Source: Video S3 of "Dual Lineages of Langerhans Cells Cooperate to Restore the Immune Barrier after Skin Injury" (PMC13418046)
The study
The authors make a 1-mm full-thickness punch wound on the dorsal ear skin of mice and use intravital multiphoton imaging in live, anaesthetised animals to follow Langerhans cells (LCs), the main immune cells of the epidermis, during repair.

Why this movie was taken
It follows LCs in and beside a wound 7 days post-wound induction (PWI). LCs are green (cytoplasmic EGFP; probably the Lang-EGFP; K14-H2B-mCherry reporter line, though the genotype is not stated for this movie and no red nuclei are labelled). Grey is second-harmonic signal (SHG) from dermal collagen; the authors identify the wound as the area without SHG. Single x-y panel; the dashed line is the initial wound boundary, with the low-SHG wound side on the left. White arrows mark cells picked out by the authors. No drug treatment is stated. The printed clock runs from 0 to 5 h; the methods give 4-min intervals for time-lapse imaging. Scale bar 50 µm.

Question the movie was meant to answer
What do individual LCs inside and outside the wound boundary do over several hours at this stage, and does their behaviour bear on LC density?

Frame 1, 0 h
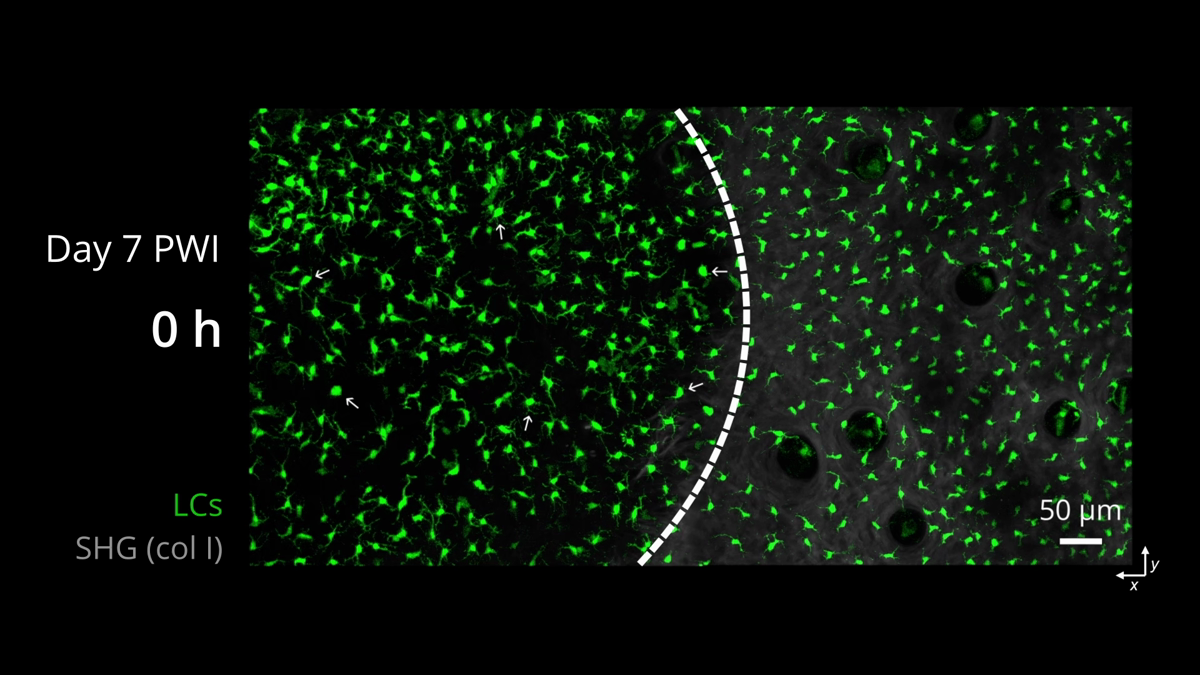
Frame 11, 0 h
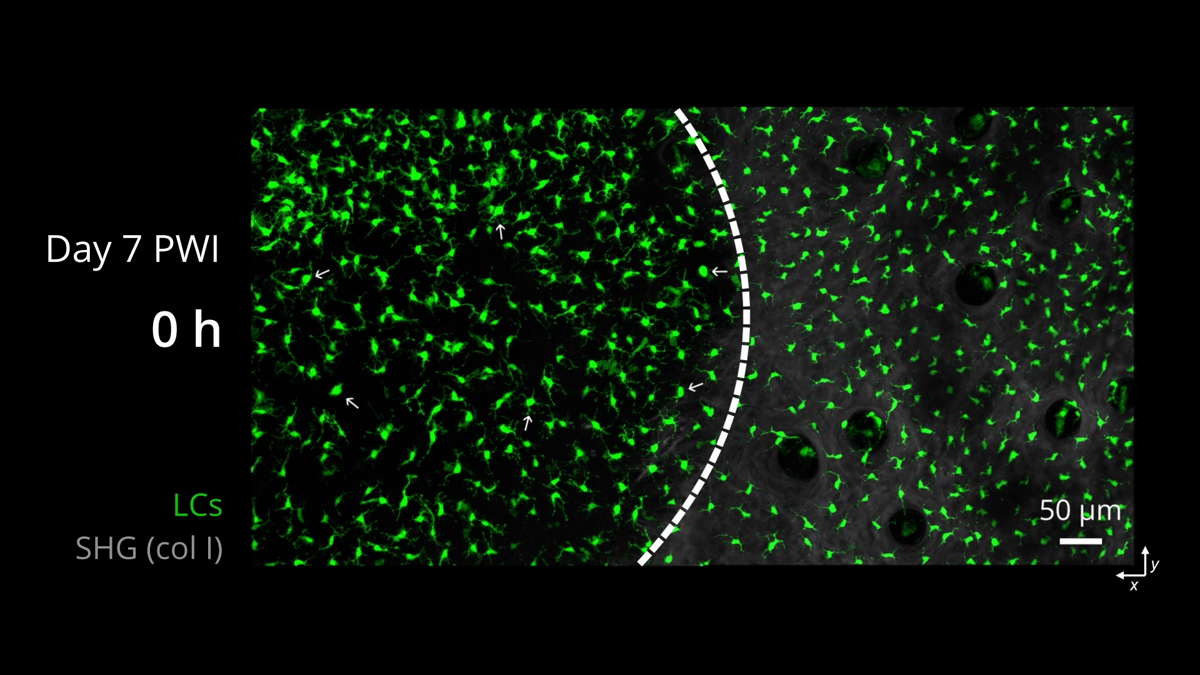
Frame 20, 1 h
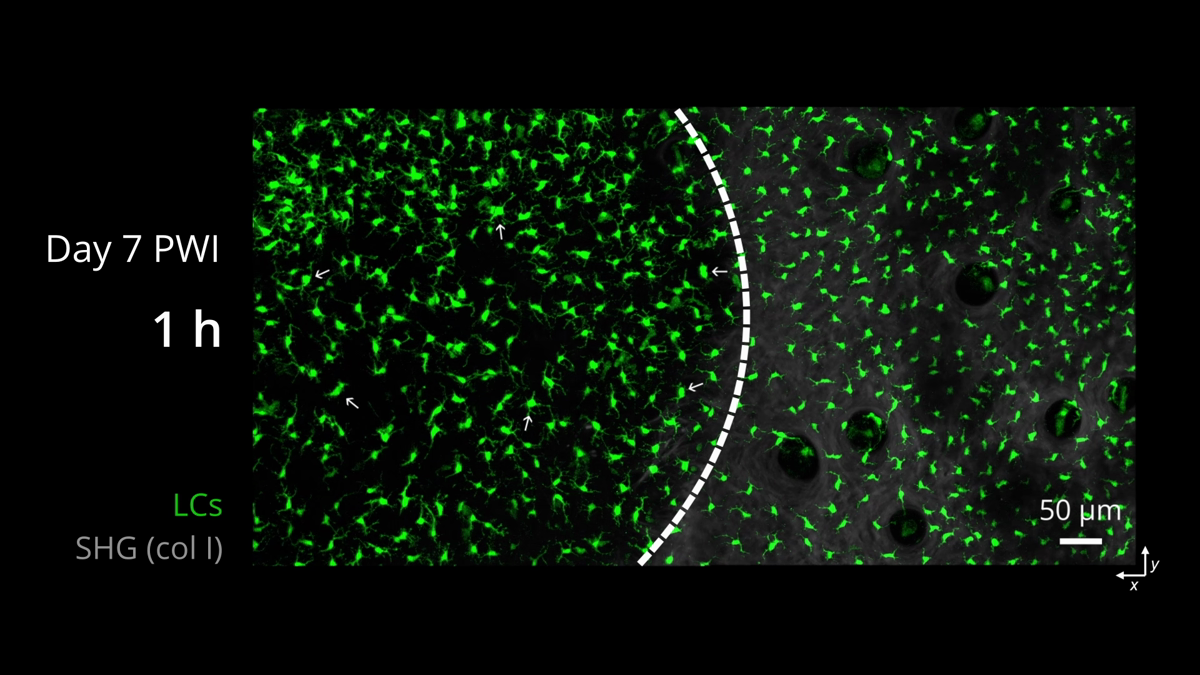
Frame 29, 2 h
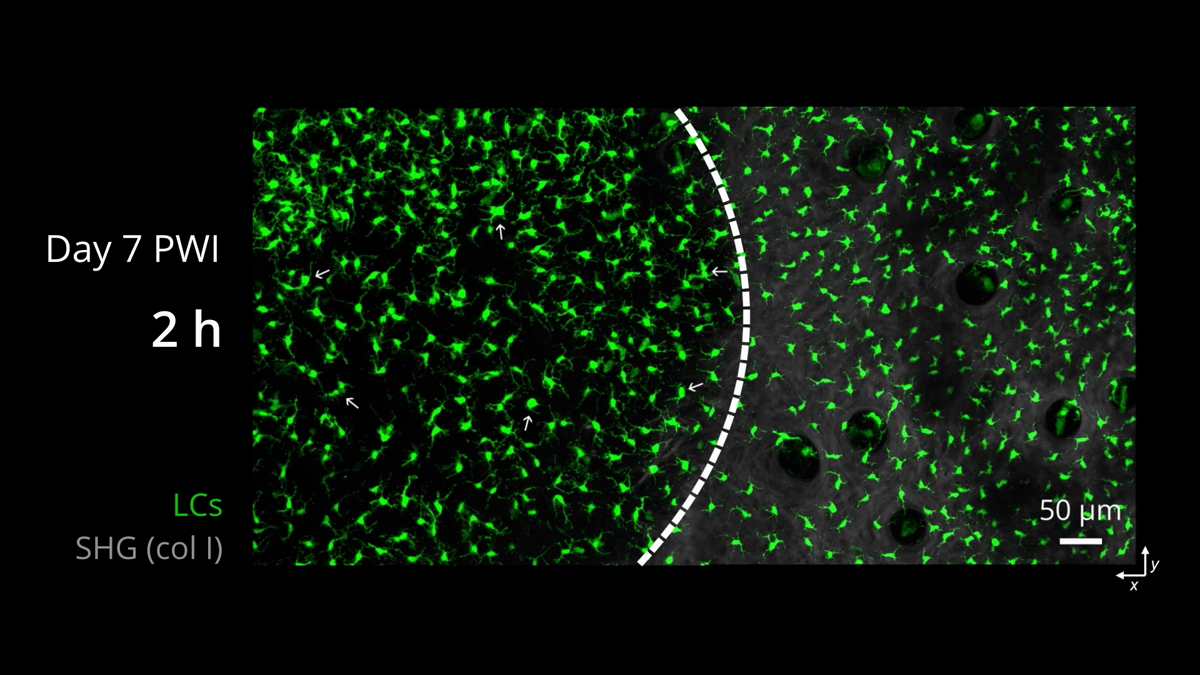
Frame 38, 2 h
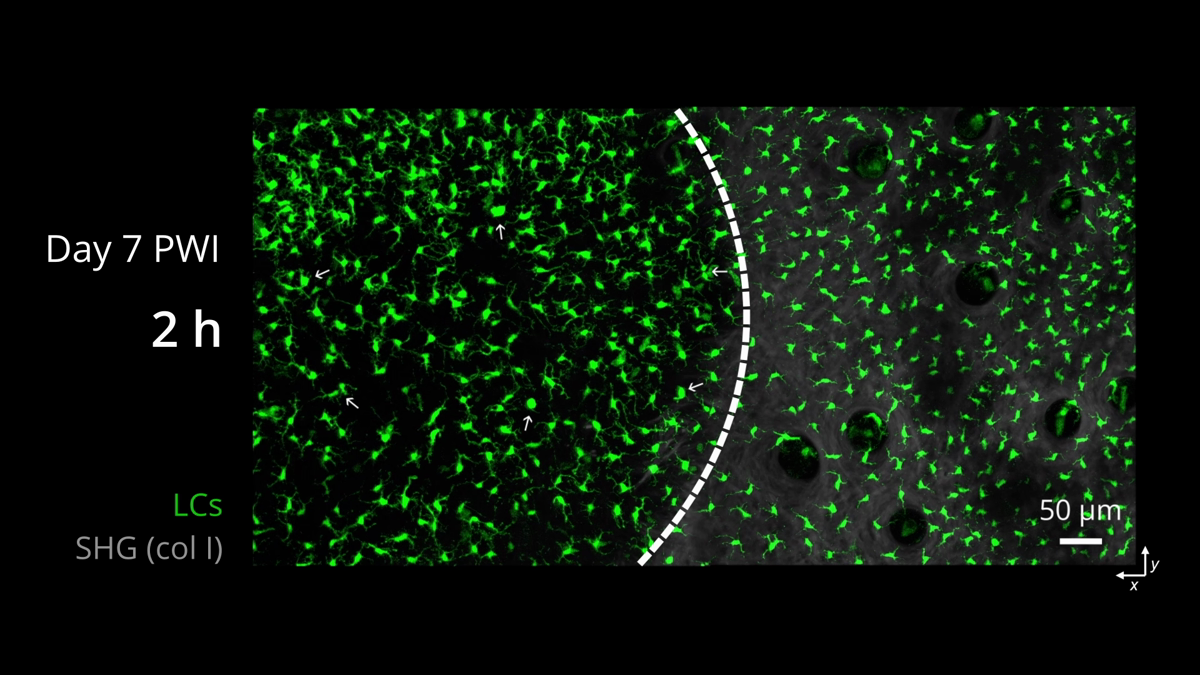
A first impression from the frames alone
Division stops at the wound boundary although density is equal on both sides. Seen: all rounding and splitting cells lie inside the wound, some just inside the dashed line. About 240 followed cells outside show none, and the notes estimate about 1,000 cells per mm² on each side. Inference: if low density were the only trigger, division should have slowed. A wound-restricted cue, such as altered keratinocytes, growth factors, or a retained state in the cells that repopulated the wound, may license division independently of neighbour spacing. With only 4-6 events in one field, the sharpness of the border is provisional.

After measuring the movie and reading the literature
Immune cells divide in healed wound, not beside
In one field seven days after a skin punch wound, 9 of about 294 Langerhans cells in the healed area completed division in five hours and none of about 261 outside clearly did; the paper already reports wound-specific division, and neither a sharp border nor independence from crowding is shown.

What cannot be tested here comes first: there is no second day-7 field, no depth data for this movie, and no experiment on a signal. The claims below concern one field of one animal.

Seven days after a punch wound, Langerhans cells have repopulated the new epidermis. The first reader saw division only inside the old outline, at equal density on both sides, and proposed a wound-restricted licence to divide.

The whole-field contrast holds. Counts per projected area are alike: 989/mm² inside and 1,027/mm² outside. Inside, five arrowed cells split, a sixth stays round, and I found four unmarked splits: 9 completed divisions of about 294 cells. Outside, 0 of about 261 clearly divided, with two unresolved cases at 27 and 61 µm. Nine against zero gives p=0.004; the authors' five marked splits alone give p=0.064. My scoring was not blind, and the swelling score that finds all nine splits misses the four cells still rounding at the end.

'Stops at the boundary' is not shown. In the two 100 µm bands beside the line the counts are 4 of 52 and 0 of 52, p=0.12.

'Independent of density' is not shown either. The 13 finished or unfinished events sit at ordinary projected density (972/mm²). But the sparsest band at the start is the one just inside the line (793/mm², partly hidden by it), and it holds four of nine divisions, against 5 of 242 deeper (p=0.055); neighbours of dividing cells were also farther away, 25.6 against 20.6 µm, untested. Figure S5 shows wound cells spread in depth at days 5 and 10, and far apart at day 5, so equal flat density may hide wider true spacing.

The best-supported explanation is stimulation associated with the healed wound, from keratinocytes or as a state of the cells that moved in, possibly acting together with a density response. The movie shows the contrast; the cause is inferred.

The source paper already says most of this: division in the re-epithelialised region at day 7, a Ki67 peak, raised epidermal IL-34, and 'wound-specific hyperproliferation' with an epithelial signal proposed. It makes the 'wound-specific rather than density' argument for progenitor recruitment. I did not find division against distance or local density in the text read, but the panels of Figure 3 could not be viewed. What is left is a single-field count. The useful test is three-dimensional spacing and division against distance in several wounds.

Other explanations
1) Low local density, in plane or in depth, drives division (about 40%, may act with the cue). For: 4 of 9 divisions lie in the sparsest band at frame 1; larger median neighbour distance at events. Fig. S5B,C: wound LCs average about 17 µm (day 5) and 80 µm (day 10) above the basement membrane, about 2.5 µm far away; S5D: wound xy spacing about 60 µm at day 5, 26 µm at day 10 (day 7 not plotted). Against: overall local density at events is ordinary, and the sparse band just outside has 0 of 52 clear divisions, with weak power and one unresolved pair.
2) A graded or edge-centred signal rather than a boundary (about 50%, within the main explanation). For: 4 of 9 divisions within 70 µm inside; border test p=0.12; the +27 µm pair. Not distinguishable from a sharp edge here.
3) Detection bias, because outside cells are smaller and scoring was not blind (about 10%). Against: viewed outside candidates show no clear split. For: the score misses late rounding on the inside and would do so outside.
4) Chance or field-to-field variation (about 5%; p=0.004-0.064 by what is counted).
5) Incoming monocyte-derived cells dividing (about 5%): the paper saw only labelled resident cells in the wound at day 5 and few progenitor-derived ones at day 10.

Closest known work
Nearest, opened: PMC13418046 (source): same movie and same conclusion of wound-specific LC proliferation with an epidermal signal candidate. Left as new: only a one-field count, 9/294 v 0/261, at similar projected density.
PMC4640173 (opened by search terms): Rsk1/2 loss halves LC density through reduced adult proliferation, and LC size rises as density falls; no wound or border.
PMC5799717 (review, opened by search terms): signals driving in situ LC proliferation unknown, keratinocyte IL-34 required for LCs; no wound-edge mapping.
PMC2806478 (Chorro 2009; tried, not in the open collection; title only from a reference list): LC proliferation in neonates, homeostasis and inflammation. The source likens its finding to neonatal and MC903-inflamed skin, citing a reference 38 I did not identify.

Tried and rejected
Absolute roundness score as a count: permissive, arrowed and resting cells overlap. Swelling score as a complete detector: misses the 4 cells still rounded or swollen at the end. Growth in soma number (294 to 321 inside, 261 to 278 outside) as division: brightness rises about 20% and dim cells cross threshold. New tracks as divisions: outside births mostly dim cells, one under the dashed line. Sharp edge: 4/52 v 0/52, p=0.12, not supported. Density independence: mixed, because of 4/52 just inside v 5/242 deeper, p=0.055, and larger neighbour distance at events. Some frames are near-duplicates, so frame number is only a rough clock.

